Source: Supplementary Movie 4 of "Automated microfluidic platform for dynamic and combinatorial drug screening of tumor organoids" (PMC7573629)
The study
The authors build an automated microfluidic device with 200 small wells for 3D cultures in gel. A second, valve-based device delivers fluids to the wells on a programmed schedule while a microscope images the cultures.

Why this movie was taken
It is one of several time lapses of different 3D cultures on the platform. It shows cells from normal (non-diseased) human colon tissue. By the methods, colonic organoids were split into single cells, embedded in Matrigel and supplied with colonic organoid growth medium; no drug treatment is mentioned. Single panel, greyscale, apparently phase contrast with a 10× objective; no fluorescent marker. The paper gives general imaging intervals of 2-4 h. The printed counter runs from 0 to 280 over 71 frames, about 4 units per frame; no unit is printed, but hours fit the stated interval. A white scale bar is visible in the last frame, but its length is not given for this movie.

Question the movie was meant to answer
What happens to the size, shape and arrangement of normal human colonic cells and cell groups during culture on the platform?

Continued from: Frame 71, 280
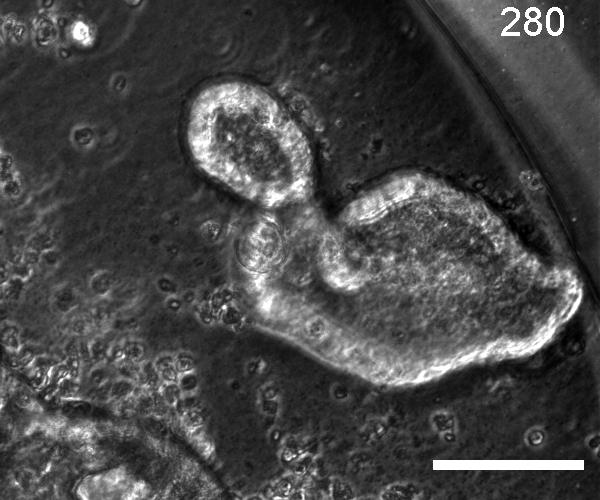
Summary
Normal colonic epithelium builds organoids by adhering, polarising, and probably pumping fluid into a sealed lumen. Cell junctions, wall tension and the surrounding gel then resist or redirect that pressure. Here, cohesive clusters closed into smooth bodies by clock 8-28, while loose clusters and isolated cells did not. The lobed mass beside the well wall cleared into a cyst and abruptly inflated about 1.7-fold in projected area at 64-68. It dented at 80, then enlarged again by more than half between 76 and 88, mostly in the last step. Neighbouring large cysts swelled and retreated repeatedly, and shifted one another, probably through the gel; one small ring ended squeezed between two of them.

From 124 the wall cyst formed a waist between bulb and neck, with an attached lobe around its own cavity. It lengthened until about 156. By 208 its upper wall was sunken and thick; by 220 neck and bulb walls met in a deep fold. The bulb regained its width by 232, shifted bodily at 236, and widened from 240 to 280 without clear thinning, suggesting added epithelium as well as fluid. No division was identifiable, and focal changes limit measurements of wall thickness.

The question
The movie answers it partly. Cohesive groups become hollow, walled organoids, and the largest enlarge greatly but unevenly. Their shape goes from lobed mass (0) to taut cyst (88-96), waisted cyst with an attached lobe (144), and folded, thick-walled compartments (208, 280). The large bodies move and crowd one another, whereas the small central ring barely grows and most isolated cells remain small throughout. The movie does not clearly show single cells founding large organoids, because those came from masses already present at clock 0. It also cannot establish cell number, cell identity or true volume: there are no markers, several bodies leave the view, and focus varies.

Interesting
First, the wall cyst enlarges in bursts, at 64-68 and 84-88, with a dented wall between them. I am fairly confident of the bursts, less of any leak at the dent, because the projected area did not fall. Luminal dextran with a junction reporter would test it; CFTR inhibition should slow the bursts if chloride secretion drives them, as it slows stimulated swelling of human intestinal organoids (PMC5101536).

Second, a taut cyst becomes thick-walled and folded between 124 and 280. This could be crypt-like morphogenesis, or simply wall buckling at lower pressure. The fold is clear; its cause is uncertain. Three-dimensional imaging with LGR5, KRT20, EdU and myosin markers, plus myosin inhibition or controlled luminal pressure, would separate these.

Third, isolated cells stay small for the whole movie while cohesive masses grow. The platform does not forbid growth from small beginnings: in the paper's movie of pancreatic tumour organoids, much smaller bodies grow into cysts. Lost contact or niche signals might hold the colonic cells quiescent, or they may be dead. I am confident of the lack of growth, not its reason. Viability dye, EdU, ROCK inhibition and sorted single cells versus defined clusters would test it.

